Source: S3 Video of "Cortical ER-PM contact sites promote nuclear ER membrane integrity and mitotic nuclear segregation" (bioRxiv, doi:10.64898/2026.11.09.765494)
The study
The authors compare wild-type Saccharomyces cerevisiae with "Δ-s-tether" cells, which lack seven proteins that tether the cortical ER to the plasma membrane. They test whether these contacts matter for the nuclear envelope, which is continuous with the ER, and for the nucleus during mitosis. Yeast mitosis is closed: the nuclear envelope stays intact.

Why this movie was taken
To follow the nuclear membrane relative to microtubules and the bud in untreated, asynchronously growing cells from preanaphase. Left panel, WT; right panel, Δ-s-tether (both labelled). Red: NLS-PA-mCherry, a nuclear-targeted probe that binds phosphatidic acid, used to mark the nuclear membrane. Yellow: Venus-Tub1 (tubulin), marking intranuclear and astral microtubules. Live Airyscan confocal imaging at 30°C, one image every 30 s. No clock or scale bar is visible in the frames seen; the legend gives playback as "real time", which is unclear given the 30 s interval.

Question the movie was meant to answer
How do the shape and position of the nuclear membrane change relative to the microtubules and the bud in each strain?

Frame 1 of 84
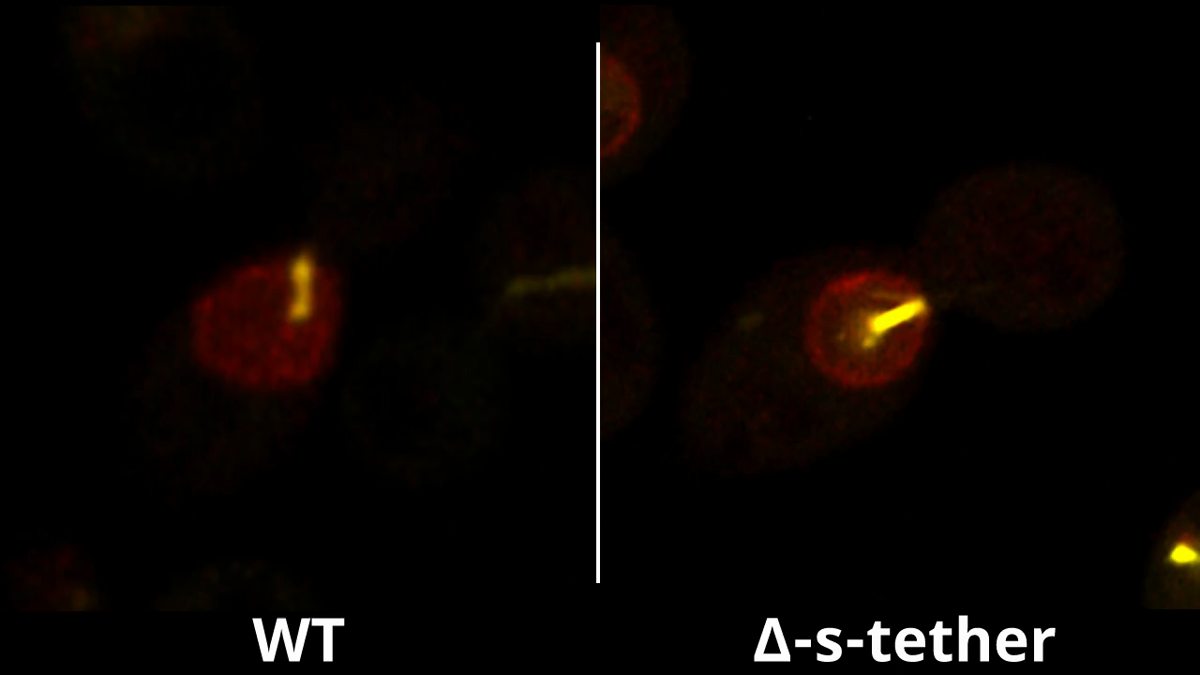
Both cells are in preanaphase: a short bipolar spindle has formed, and one undivided nucleus sits in the mother beside the bud neck. Budding yeast divides without dismantling its nuclear envelope, so the spindle, built between two spindle pole bodies embedded in that envelope, must elongate inside it and draw the nucleus through the neck. From other work, astral microtubules on the outer faces of the poles orient it, through Kar9–myosin transport along actin cables and then dynein pulling at the cortex (PMC3983083). The envelope is continuous with the ER, whose cortical part is normally pinned to the plasma membrane. Removing the tethers tests whether that anchorage restrains or shapes the nuclear membrane while microtubules pull on it.

In both strains Venus-Tub1 marks a compact bar with one end at the neck-facing nuclear edge. The Δ-s-tether spindle already lies nearly along the mother-bud axis, whereas the WT spindle is still about 35° off it. In the Δ-s-tether cell a faint astral microtubule seems to reach into the large bud, and NLS-PA-mCherry outlines a nearly round nucleus. In WT the probe looks more diffuse across a slightly angular nucleus, perhaps because of the focal plane or more unbound probe. Neither bud contains nuclear signal yet, and the mutant nucleus shows no obvious deformation at this stage.

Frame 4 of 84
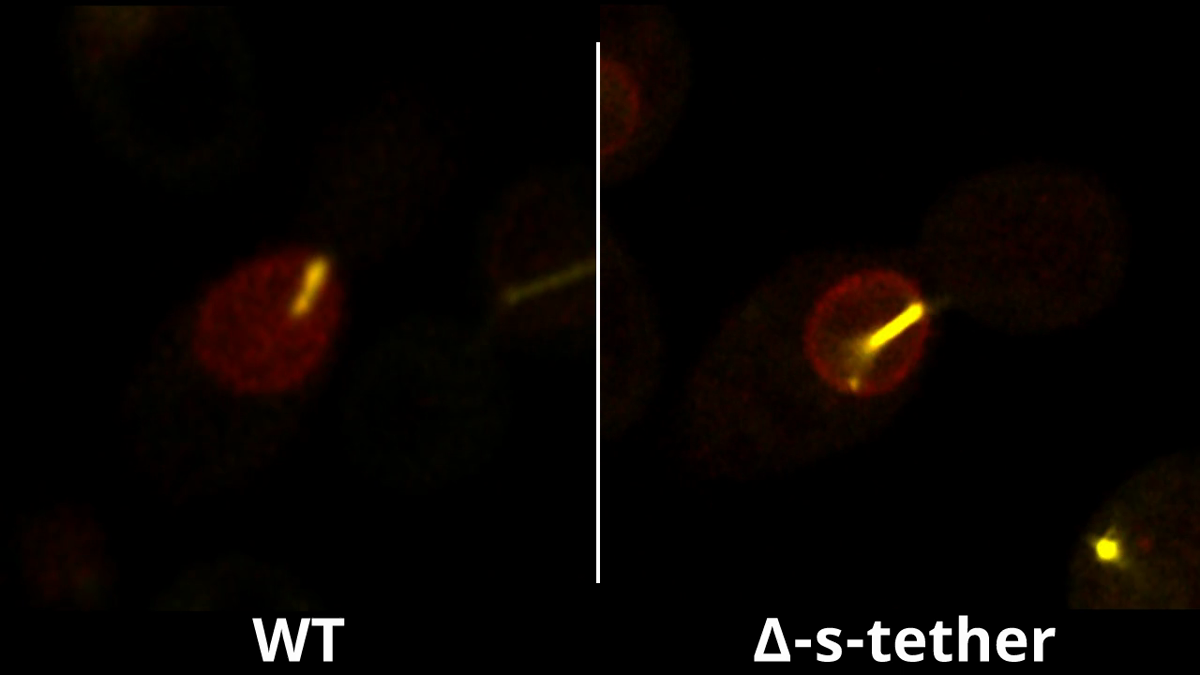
Both spindles are swivelling rather than clearly elongating over this first 30 s interval, so both cells remain in preanaphase. The WT spindle turns by about 20° toward the mother-bud axis at constant length, its leading pole staying against the neck-facing envelope, and the nucleus looks smoother and slightly drawn out toward the neck. Astral microtubules probably exert this torque, though none is clear in WT here.

In Δ-s-tether, the bud-side pole stays by the neck, where a faint astral microtubule still extends, while the mother-side pole swings deeper into the nucleus. A dim tubulin trail now runs from that pole to a spot at the nuclear rim; it could be an astral microtubule passing over the nucleus. The apparent slight lengthening may just be tilt. Nearly stable length fits the metaphase balance from other work, with cohesed sister chromatids resisting kinesin-5 sliding. The mutant envelope stays round, so losing the tethers has not yet visibly deformed it.

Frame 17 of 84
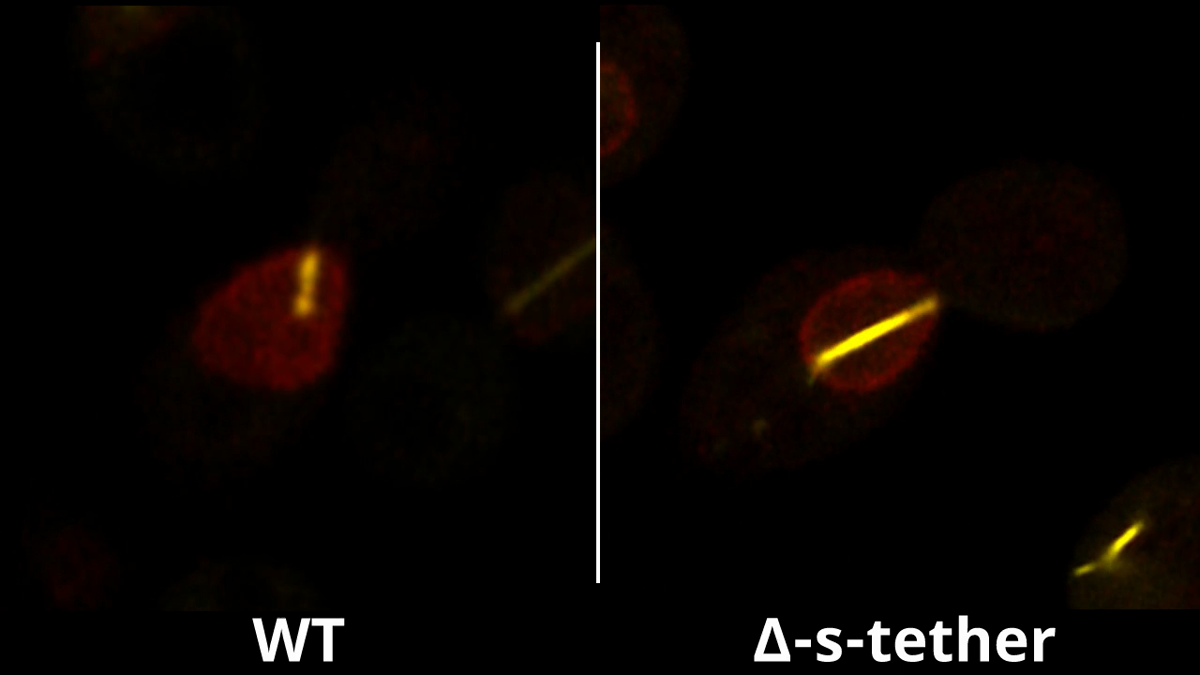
The Δ-s-tether cell has probably entered anaphase: its spindle lengthens only modestly over the first half-minute, then by about half within the next 30 s, to span the whole nucleus. From other work, separase cleaving cohesin lets kinesin-5 and midzone motors slide the pole-to-pole microtubules apart, in a fast phase of about 1 µm/min (PMC5192431). If this nucleus is about 2 µm across, the jump is at least that fast, although untilting may contribute to it. The envelope is now oval and drawn to a point at the neck, with the other pole at the opposite rim, so the spindle is probably stretching it from within. Forked tubulin strands extended from the mother-side pole just before elongation, and a short stub remains there. This supports the earlier astral-microtubule reading.

The WT cell is still in preanaphase. Its spindle stays short and swings back away from the mother-bud axis by about 15°, so its earlier turn did not last. Its nucleus tapers toward the neck, and an astral microtubule reaches toward the bud, clearest halfway through this interval and fainter now. Because this spindle has not elongated, external astral pulling probably shapes the taper. The cells are asynchronous, so the mutant's lead says nothing about strain, and neither nucleus has clearly entered the bud.

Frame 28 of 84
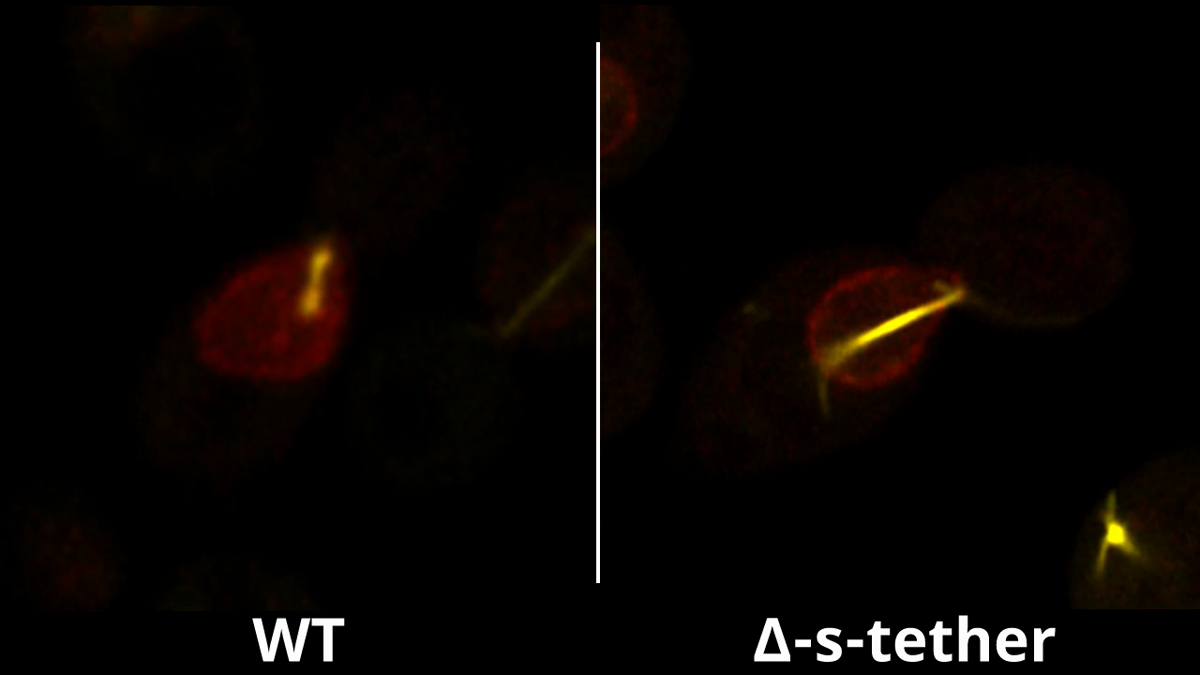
The Δ-s-tether nucleus is being drawn into the bud neck, mainly by movement of its leading pole. Over 1 min this pole advances through the neck, the mother-side pole hardly moves, and NLS-PA-mCherry outlines a teardrop tapering to the leading pole. A long astral microtubule from that pole curves along the bud cortex, a geometry from which cortical dynein could pull. However, Scs2 and Scs22 are two of the missing tethers (PMC8923467), and cells lacking just these lose most lateral dynein sliding, positioning the spindle instead mainly by capturing and shrinking microtubule ends at the bud tip (PMC6080947). The pulling mode is therefore open, and dynein is not imaged. An astral microtubule also lengthens from the mother-side pole, and a short strand folds back from the bud-side pole.

The spindle lengthens by nearly a fifth in this minute, more slowly than in the preceding jump. If the nucleus started about 2 µm across, that is about 0.4 µm/min, close to the slower phase of budding-yeast anaphase in other work (PMC5192431). Anaphase therefore remains the likeliest stage, though chromosomes are not imaged. The bulk of the nucleus remains in the mother.

The WT spindle stays short beside the neck, so that cell remains in preanaphase with its nucleus still tapered.

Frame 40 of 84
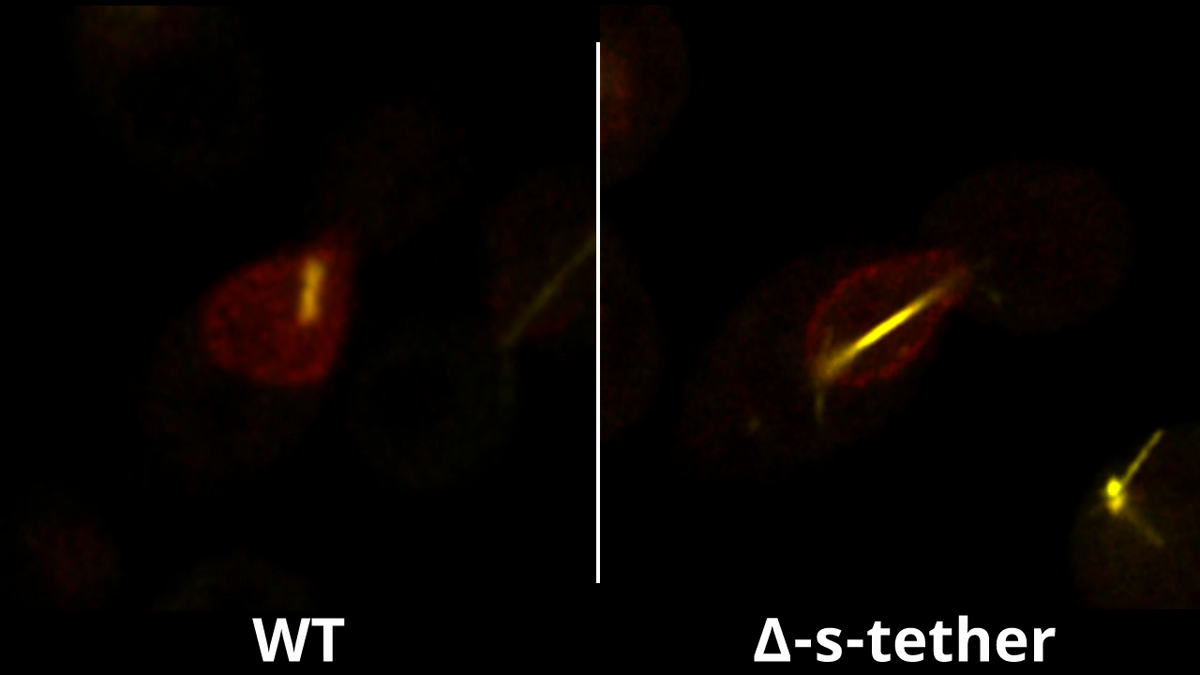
Astral microtubules in the Δ-s-tether cell turn over within tens of seconds while its nucleus stays threaded into the neck. The long bud-cortex microtubule is gone within 30 s, leaving short remnants in the bud, and the mother-side one grows, then shrinks, as expected of dynamic instability. Over this 1 min the spindle lengthens only slightly and tilts further into line with the neck, while the envelope narrows from a teardrop toward a spindle shape. With no long bud microtubule in view, the internal spindle may help hold this shape, though astral microtubules could lie out of focus. The dimming bud-side end makes the lengthening hard to measure, but a small gain over 1 min is compatible with slow anaphase.

The WT spindle remains short and its bud-side pole slips back from the neck. Meanwhile a small lobe of its nuclear envelope extends into the neck beyond the pole, then partly shrinks to a tip. The lobe first appears as the pole withdraws, so pulling on this pole alone does not explain it; the envelope may be held or drawn there otherwise.

In a neighbouring Δ-s-tether cell, one tubulin focus resolves into two, probably separating spindle poles, although rotation could also reveal them.

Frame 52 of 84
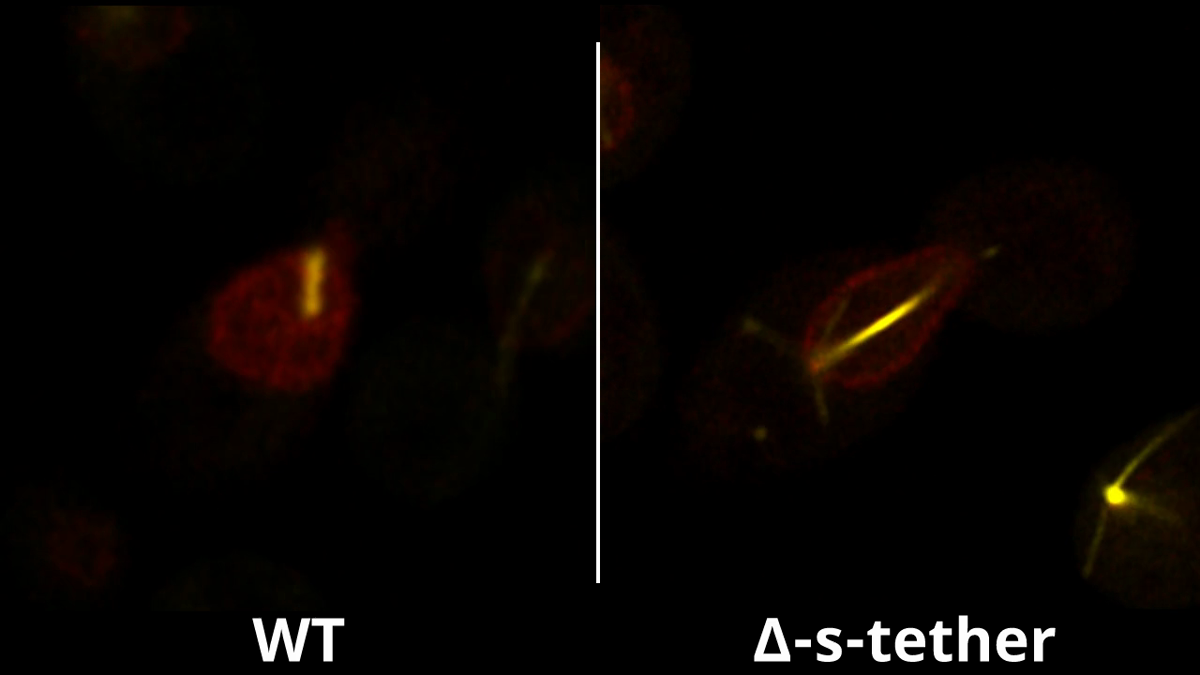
The Δ-s-tether cell shows little further spindle elongation over this 1 min, too short and too tilted an interval to call an arrest. Venus-Tub1 is brightest mid-spindle and dimmer toward both poles. This could mark overlapping interpolar microtubules, as in anaphase midzones, or poles tilted out of focus, which would also hide slow lengthening.

Its mother-side pole gains astral reach: within the last 30 s one microtubule becomes clear, extending to a focus near the mother cortex beside the persisting shorter one, while only a short remnant projects into the bud. Pulling on both sides could oppose nuclear entry, but force is not visible. The nuclear envelope stays smooth and tapered, and its tip advances further through the neck, with most of the nucleus still in the mother. Nuclear entry thus continues although the spindle barely lengthens and no long bud microtubule is in view.

The WT spindle also keeps its length, but its nucleus looks rounder, with a narrow tip pointing into the neck beyond the pole, so the envelope again extends past the spindle.

In the neighbouring Δ-s-tether cell, the two tubulin foci have become one with radiating microtubules, so I withdraw pole separation; rotation of a short spindle is likelier.

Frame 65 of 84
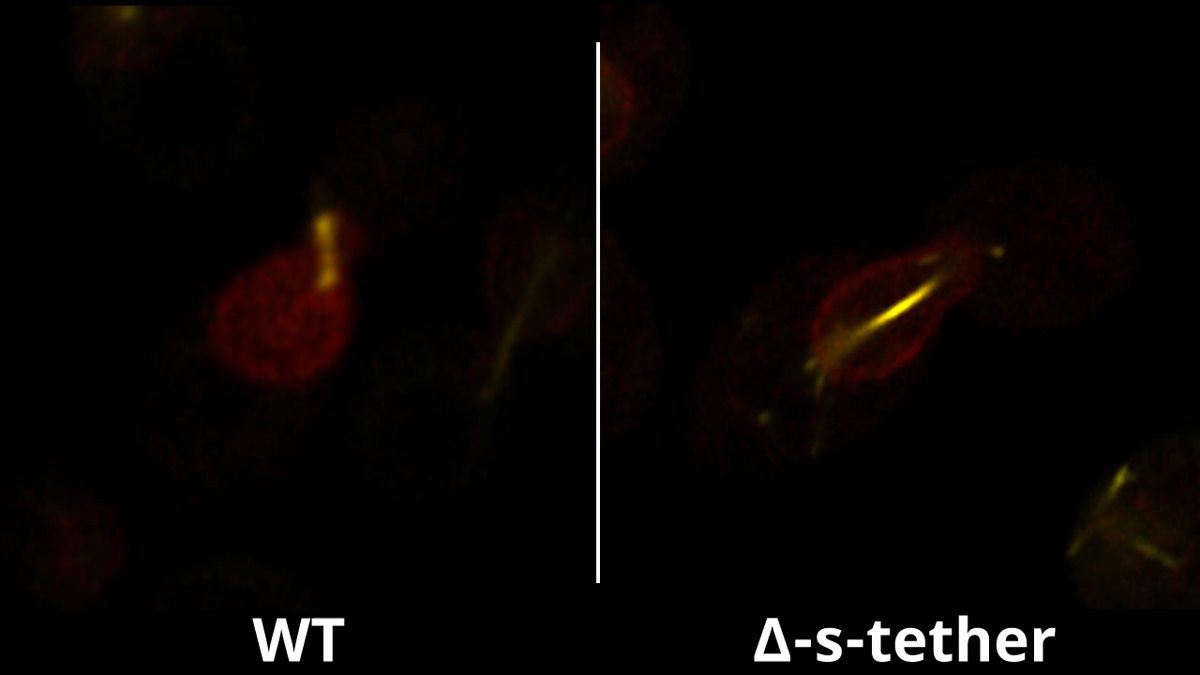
The WT spindle is now moving into the bud neck without elongating much, and the nucleus follows only partly. Over 1 min both poles shift bud-ward, while the NLS-PA-mCherry-marked body stays round in the mother and a narrow lobe occupies the neck beside the spindle. A faint astral microtubule projects bud-ward from the leading pole, so cortical pulling, probably dynein-driven, may be drawing the spindle in. Venus-Tub1 is now brighter near both poles than between them, the pattern of short kinetochore microtubules in metaphase, which supports preanaphase. In a neighbouring WT cell a much longer spindle, earlier lying in one cell body and partly out of view, has moved across the neck, with faint nuclear signal around its leading part, so nuclear entry does occur in this strain.

The Δ-s-tether spindle reaches a little further bud-ward, then dims at both ends, so its length cannot be followed securely. Its long mother-side astral microtubule shortens and disappears while another reaches faintly toward the mother cortex, so the opposing pull I suggested is at most transient. The envelope changes from a smooth taper to a rounder body with a narrow neck extension. Slightly more of it now lies past the neck, but most of the nucleus remains in the mother.

The neighbouring mutant cell's bright focus opens into dispersed strands, consistent with a pole moving out of plane.

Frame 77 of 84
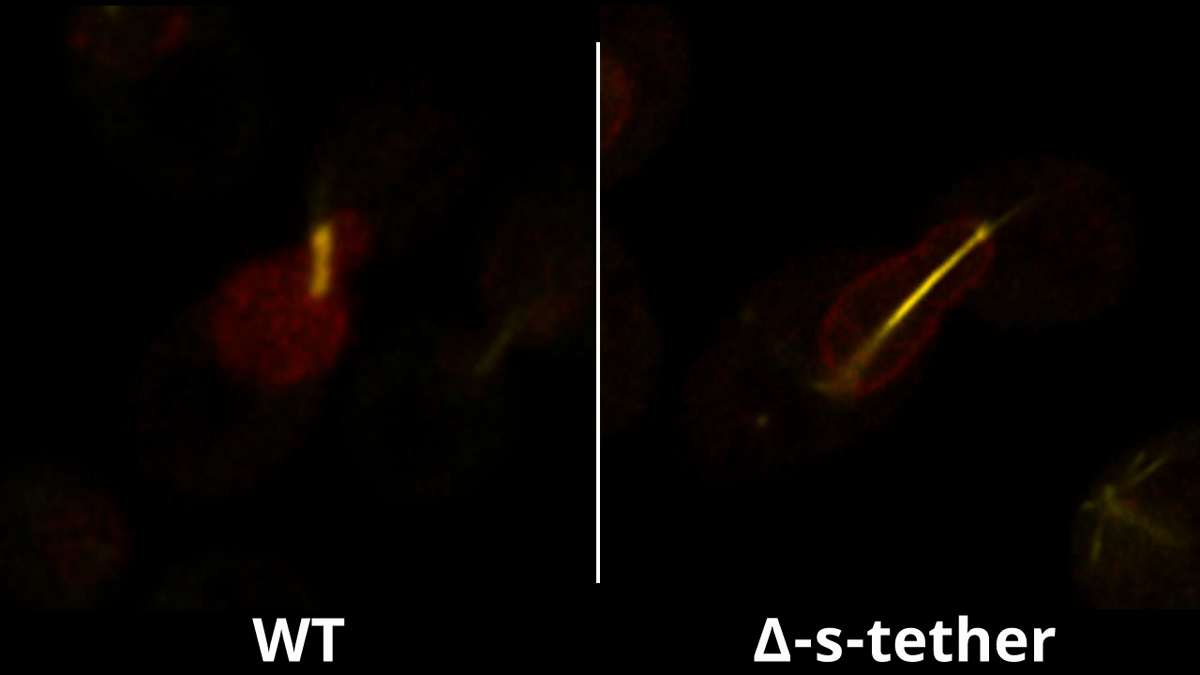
The Δ-s-tether cell is now drawing its leading spindle pole and nucleus through the neck into the bud. Within the last 30 s this pole moves bud-ward by about a quarter of the starting nuclear diameter, and the spindle turns with it. The mother-side end is dim, so shift and elongation cannot be separated well, but the spindle is now roughly a fifth longer than 2 min earlier, compatible with slow anaphase. The leading pole carries an astral microtubule running straight into the bud, which fits a cortical pull, possibly by dynein holding its end at the bud tip, the mode that persists without Scs2 and Scs22 (PMC6080947). The envelope remodels with it: its bud-side extension broadens into a lobe, making an hourglass nucleus with roughly a fifth of its outline past the neck. Venus-Tub1 now runs continuously to the leading pole, so the earlier mid-spindle brightness was at least partly tilt, not only a midzone.

The short WT spindle slips back toward the mother within 30 s, then partly returns, so the entry I described was a transient excursion. In other work, spindles of metaphase-arrested cells likewise shuttle across the neck while the nuclear envelope keeps spanning it (PMC5365125). The WT nuclear lobe persists during the retreat and then looks fuller, so it does not simply follow the pole.

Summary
Budding yeast divides its nucleus inside an intact envelope. The spindle elongates within it, while astral microtubules orient the poles and help draw the nucleus through the bud neck. The 84 frames hold 14 distinct images, each shown for several frames, so at one image every 30 s the movie covers about 6.5 min. Over that time the WT spindle stayed short. It turned toward the mother-bud axis at 0.5 min, swung back, entered the neck at about 5–5.5 min, slipped back by 6 min and partly returned by 6.5 min. Its nuclear envelope tapered toward the bud by 1.5 min and put a narrow lobe into the neck from about 3 min.

The Δ-s-tether spindle roughly doubled in length by 1.5 min, with the largest jump between 1 and 1.5 min, then lengthened slowly to more than three times its starting length at 6.5 min. A fast step followed by slow lengthening resembles the two phases of budding-yeast anaphase in other work (PMC5192431), though there is no scale bar and tilt affects these lengths. Its envelope changed from round to a teardrop (2.5 min), a narrow taper (3.5–4.5 min) and an hourglass (6.5 min), when the leading pole moved into the bud with an astral microtubule ahead of it. Neither nucleus had divided by the last image, so no completed anaphase was seen. Dynein pulling and kinesin-5 sliding are inferred from other work.

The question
This movie answers the question partly. It shows how each envelope moves relative to its spindle, but not through division. In Δ-s-tether, the envelope follows a nucleus-spanning, elongating spindle, from round (frame 1) to pointed (17), tapered (40, 52) and hourglass-shaped (77); its outline goes from about 1.2 to 2.6 times longer than wide. In WT, it tapers beside a short spindle (17), then extends into the neck beyond or beside the leading pole (34, 40, 52, 77), so it does not simply follow that pole; its outline goes from about 1.2 to 1.6. Most nuclear signal stays in each mother, with roughly a fifth of the outline past the neck in Δ-s-tether and a tenth in WT at the end. With one main cell per strain, at different mitotic stages and in single-plane-like views, these differences cannot be assigned to tether loss. A neighbouring WT cell moves a longer spindle across its neck, but it is too faint and partly out of view to serve as a matched control.

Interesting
1. The WT nuclear lobe appears as the spindle pole withdraws (frame 34), reaches past the pole (40, 52) and persists through a second retreat (71). The envelope could be held or drawn into the neck independently of the pole, perhaps through ER. An envelope spanning the neck while the spindle shuttles is known from metaphase-arrested yeast (PMC5365125). I am moderately sure of the lobe, unsure of the cause. Test: 3D imaging with a pole marker and an integral envelope marker, plus nocodazole.

2. The Δ-s-tether nucleus still enters the neck although two missing tethers, Scs2 and Scs22, are needed for most lateral dynein sliding in the bud; cells lacking them pull mainly by end-on capture and shrinkage (PMC6080947). Here a long bud-cortex microtubule vanishes within 30 s (frames 28–34), and a straight one leads the final advance (77). End-on pulling is possible, but ordinary microtubule turnover plus spindle elongation could also explain this. Confidence is low. Test: Num1, dynein and tubulin imaged together every few seconds in both strains, with and without dynein.

3. NLS-PA-mCherry outlines a clear rim in Δ-s-tether (rim about 1.2–1.3 times the interior in most images) but is nearly even across the nucleus in WT (about 1). More nuclear-membrane phosphatidic acid in the mutant is possible, but focal plane or probe expression may explain it. Confidence is low. Test: rim-to-interior ratios in 3D, a non-binding probe mutant and lipidomics.

